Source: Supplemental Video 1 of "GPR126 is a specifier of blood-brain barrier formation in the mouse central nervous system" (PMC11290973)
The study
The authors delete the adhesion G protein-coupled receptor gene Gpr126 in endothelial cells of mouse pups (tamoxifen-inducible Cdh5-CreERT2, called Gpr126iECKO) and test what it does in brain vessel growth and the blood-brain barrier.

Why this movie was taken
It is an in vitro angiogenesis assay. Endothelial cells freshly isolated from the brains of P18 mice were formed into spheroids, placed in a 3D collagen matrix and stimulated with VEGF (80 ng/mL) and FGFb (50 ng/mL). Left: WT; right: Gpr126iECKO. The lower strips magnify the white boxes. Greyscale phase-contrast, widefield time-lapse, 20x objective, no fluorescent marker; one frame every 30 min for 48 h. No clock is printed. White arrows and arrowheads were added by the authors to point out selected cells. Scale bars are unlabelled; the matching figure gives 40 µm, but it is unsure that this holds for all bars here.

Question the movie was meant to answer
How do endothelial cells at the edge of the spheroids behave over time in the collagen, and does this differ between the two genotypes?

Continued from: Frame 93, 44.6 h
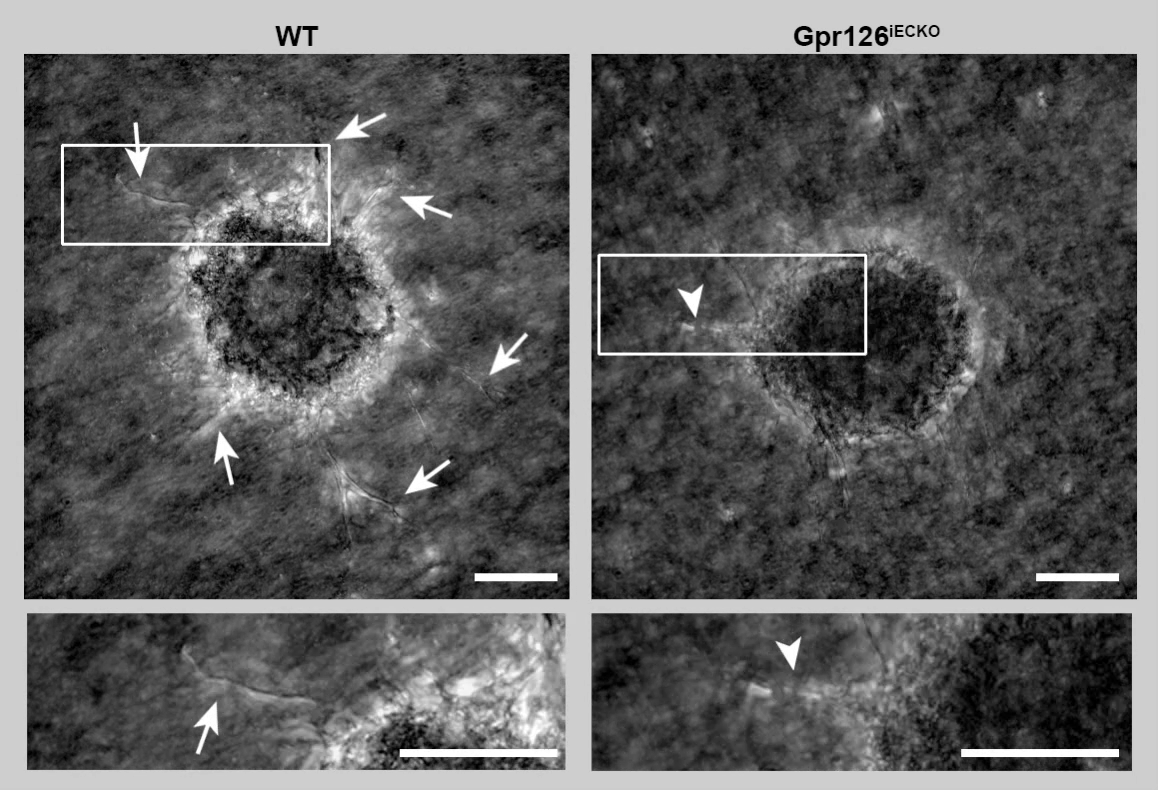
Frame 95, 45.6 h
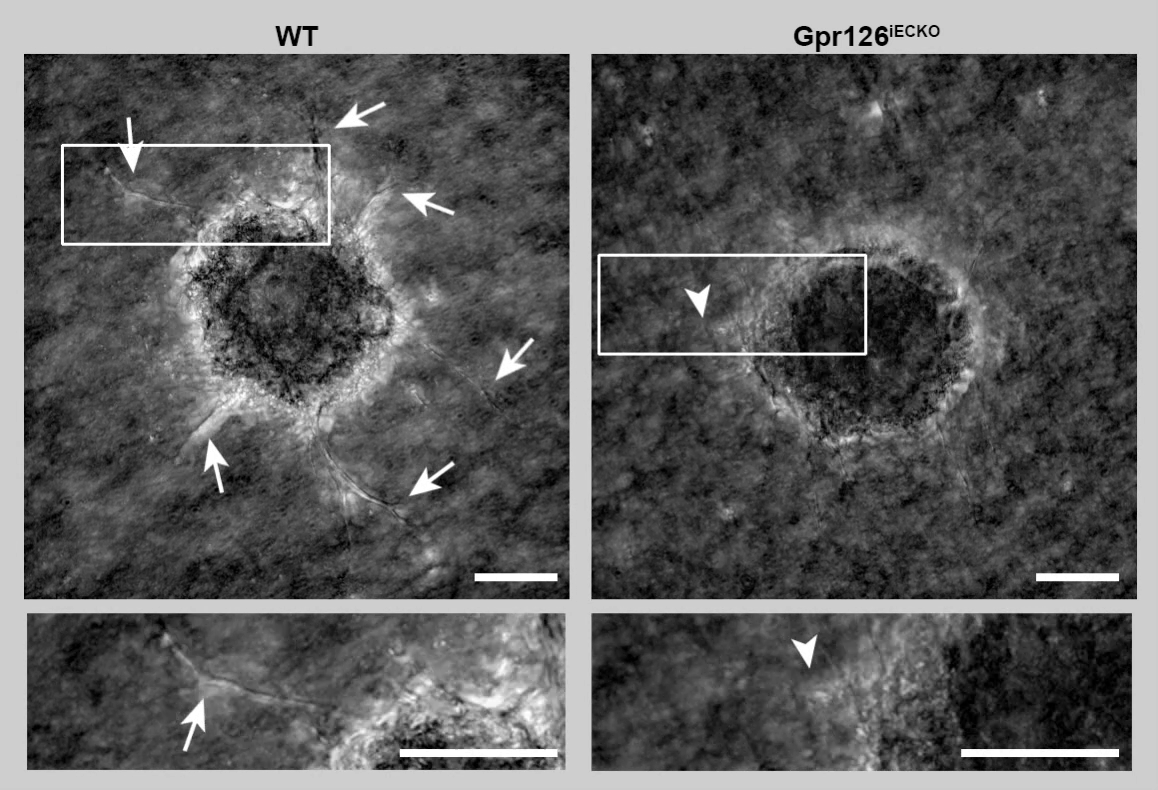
WT leaders are consolidating their links to the spheroid while the main Gpr126iECKO leader withdraws. The lower WT leader now runs as a thicker, curved strand with parallel edges into a margin drawn out to meet it, so force is probably reaching neighbours through intact junctions, and a follower may be moving in. Its downward branch fades, suggesting that one direction has been favoured. The lower-left bundle lengthens and becomes a smooth, solid strand by 45.6 h. The upper-left tip advances as its sharp bend opens. The right leader's link is traceable again from 45.1 h, so my reading of weakening hold was probably a focus effect. The fine spike beside it shrinks to a short remnant.

In the Gpr126iECKO spheroid, the left leader shortens by 45.1 h and is barely a stub at the margin by 45.6 h. This inward course fits failed adhesion and retraction better than escape, though focal loss may contribute. The lower-pole process also disappears, ending another unsuccessful cycle.

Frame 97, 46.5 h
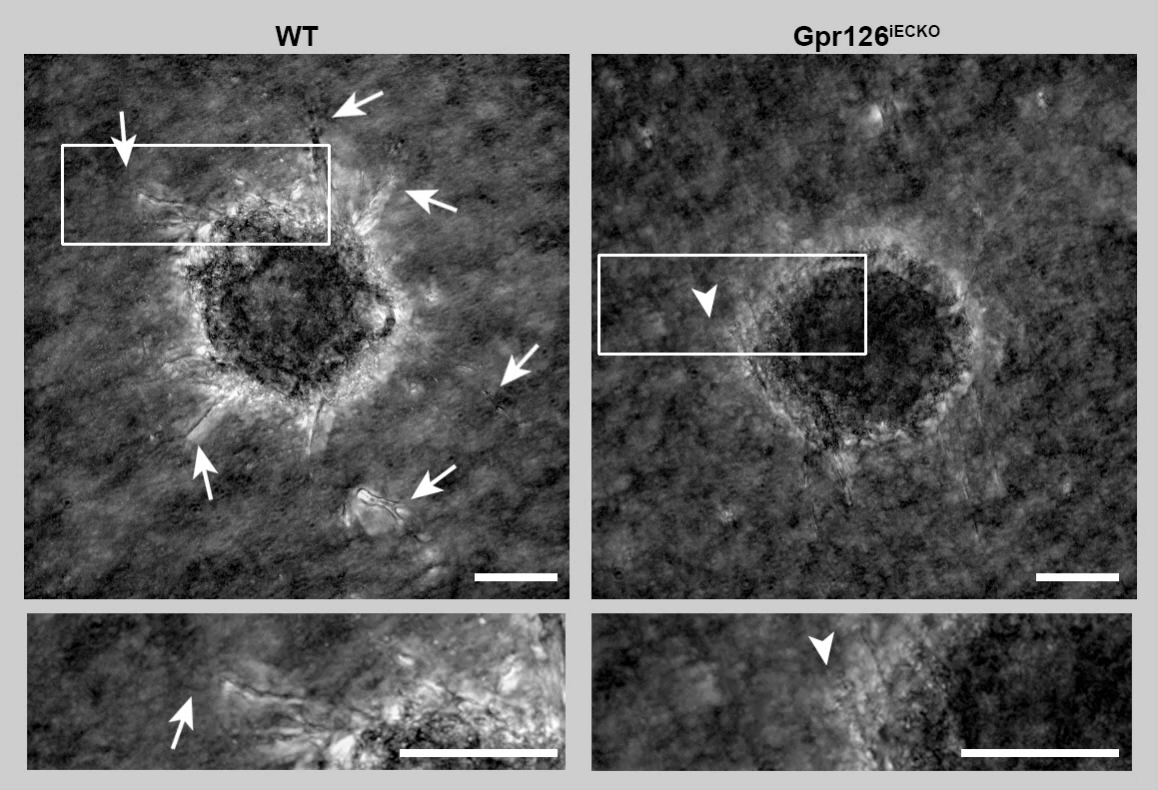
The lower WT leader now separates from its spheroid, so last note's "consolidating" was premature: the link thickened shortly before it failed. It is still a continuous strand at 46.1 h. By 46.5 h a compact, bright cell body lies in the collagen, with a clear gap between it and a short, straight stump at the margin. Both pieces are visible and reshaped, which favours a real break over focal loss. Tension probably exceeded the strength of a leader-follower junction or a stretched cell tail, so the two sides recoiled. Loss of cohesion is therefore not exclusive to the mutant.

The upper-left WT leader collapses to a short brush by 46.1 h, then partly re-extends from an attached base. The right leader's link fades, leaving a faint tip whose attachment is uncertain, while the lower-left bundle holds.

In the Gpr126iECKO spheroid, the left leader's stub merges into the margin. The lower pole bulges at 46.1 h and extends thin processes by 46.5 h, beginning another cycle.

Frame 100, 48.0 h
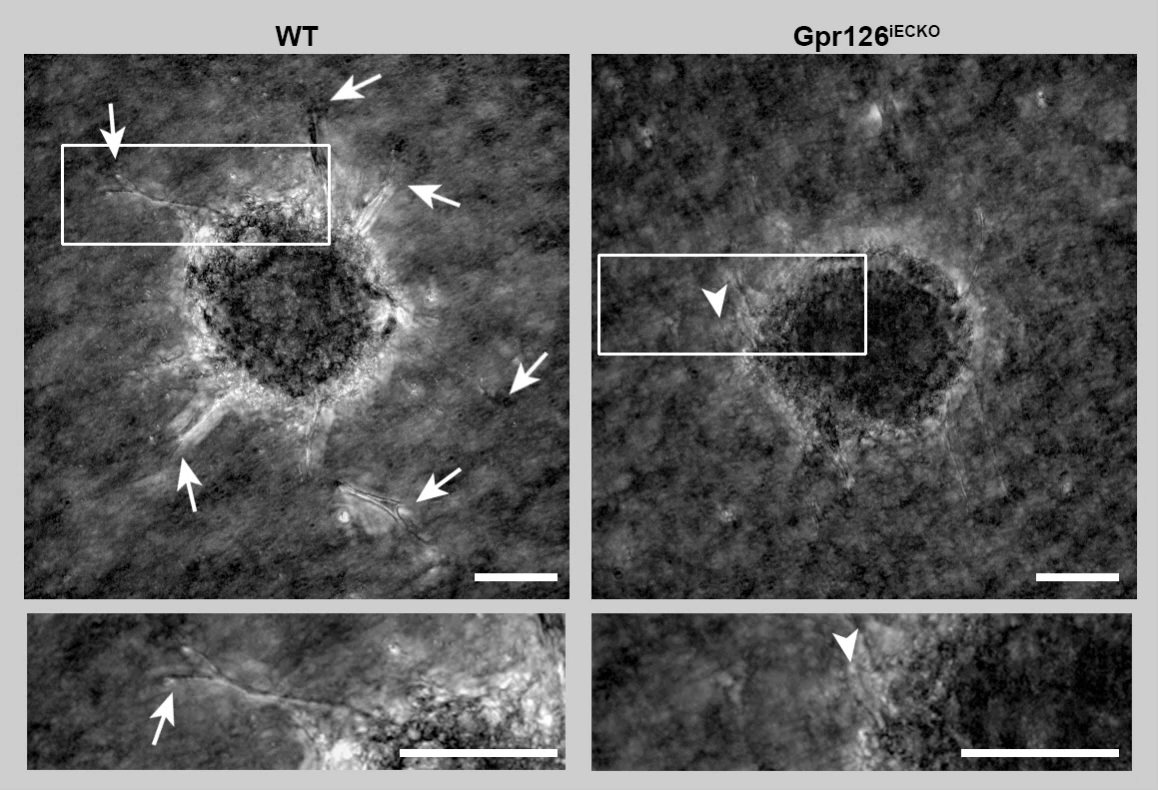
WT edge cells end the movie still invading, both as attached sprouts and as a separated cell. The upper sprout that became distinct at 44.1 h has kept growing and by 48.0 h stands about one and a half scale bars out, still joined at its base, beside a persistent upper-right bundle. The detached lower leader stretches from a compact body into a two-ended, forked shape by 47.5 h with its gap still open, so it survived the break and is spreading on new adhesions. The upper-left leader, collapsed at 46.1 h, regrows into a continuous thread with a forked tip by 48.0 h, while the lower-left bundle lengthens and holds its base. The right leader's far body persists; its link is faintly traceable at 47.0 h and then only in fragments, so its attachment is uncertain.

Gpr126iECKO edge cells still probe: fine processes sharpen at the left margin, and the lower pole keeps a short brush. Faint straight threads lie beyond the lower-right margin, either thin processes or collagen drawn taut, but no robust sprout remains. The lone cell has not moved on. The mutant's early lead has reversed. These cells start protrusions readily but rarely sustain them, so GPR126 may help stabilise integrin-based anchorage, which is a guess. One spheroid per genotype cannot settle it.

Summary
Brain endothelial cells driven by VEGF and FGF invade collagen by extending processes, gripping the matrix and pulling against neighbours that hold them through junctions. A lasting sprout needs both anchorage and cohesion. Both spheroids began closed and compact (0 h).

Gpr126iECKO cells invaded first, with brief protrusions from 4 to 10 h. Their left leader lengthened quickly from about 15 h and drew the margin into a cone (25.7 h). It crept outward more slowly until about 33 h, reaching roughly one scale bar, shortened in steps from 37.3 h, and was a stub by 45.6 h. The lower pole repeatedly extended and recoiled. At the upper right one probable cell crept back and forth along the margin from about 15 h, left it between 34.4 and 36.4 h, and stopped about 40 h.

WT cells started later, with a first spike at about 16.5 h and a clear process by 24.2 h, but opened more sites: the upper pole from 30.5 h, the right margin from 35.4 h, the upper right from 37.3 h, then the upper left and lower left. The upper bundle collapsed at 36.4 h and regrew by 38.3 h; beside it a straight sprout grew from 44.1 h. The lower leader broke from its stump at 46.5 h, survived and spread. By 48 h several WT sprouts remained, the upper one about one and a half scale bars long, against only short mutant processes.

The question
Edge cells in both spheroids probe, extend and retract, but the balance differs. WT cells increasingly convert probing into long processes or escape into the matrix (34.4, 41.7 and 48.0 h). Gpr126iECKO cells start earlier, yet their main leader returns to the margin (25.7, 41.7 and 48.0 h). The authors' legend uses arrowheads for retracting cells, and the left leader's inward course agrees.

The movie answers the first part clearly and the second only partly. It shows different outcomes in two spheroids, but WT cells also retract and one mutant cell probably escaped. With one spheroid per genotype, unequal starting shapes and one focal plane, it cannot establish a genotype effect or its mechanism.

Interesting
1. The mutant initiates early but fails to persist. GPR126 might be dispensable for protrusion yet support adhesion maturation, perhaps through integrins. The sequence is clear here; the link to the gene is a guess. Score protrusion onset and lifetime in many spheroids, image paxillin and active β1 integrin, and try rescue with Gpr126.

2. The WT lower leader broke away just after its link thickened, leaving a stump. Tension may have exceeded the strength of a junction, or torn a stretched cell tail. I am fairly sure of the break, but not of its site. Label membranes, nuclei and VE-cadherin in 3D, and test mild myosin inhibition.

3. The WT upper pole regrew where its bundle had collapsed, and the mutant lower pole kept re-extending. Aligned or degraded collagen might guide re-entry, or the same responsive cells might remain there. The recurrence is clear, its cause uncertain. Image collagen by reflection or second-harmonic microscopy with tracked single cells, and inhibit matrix metalloproteinases after the first collapse.

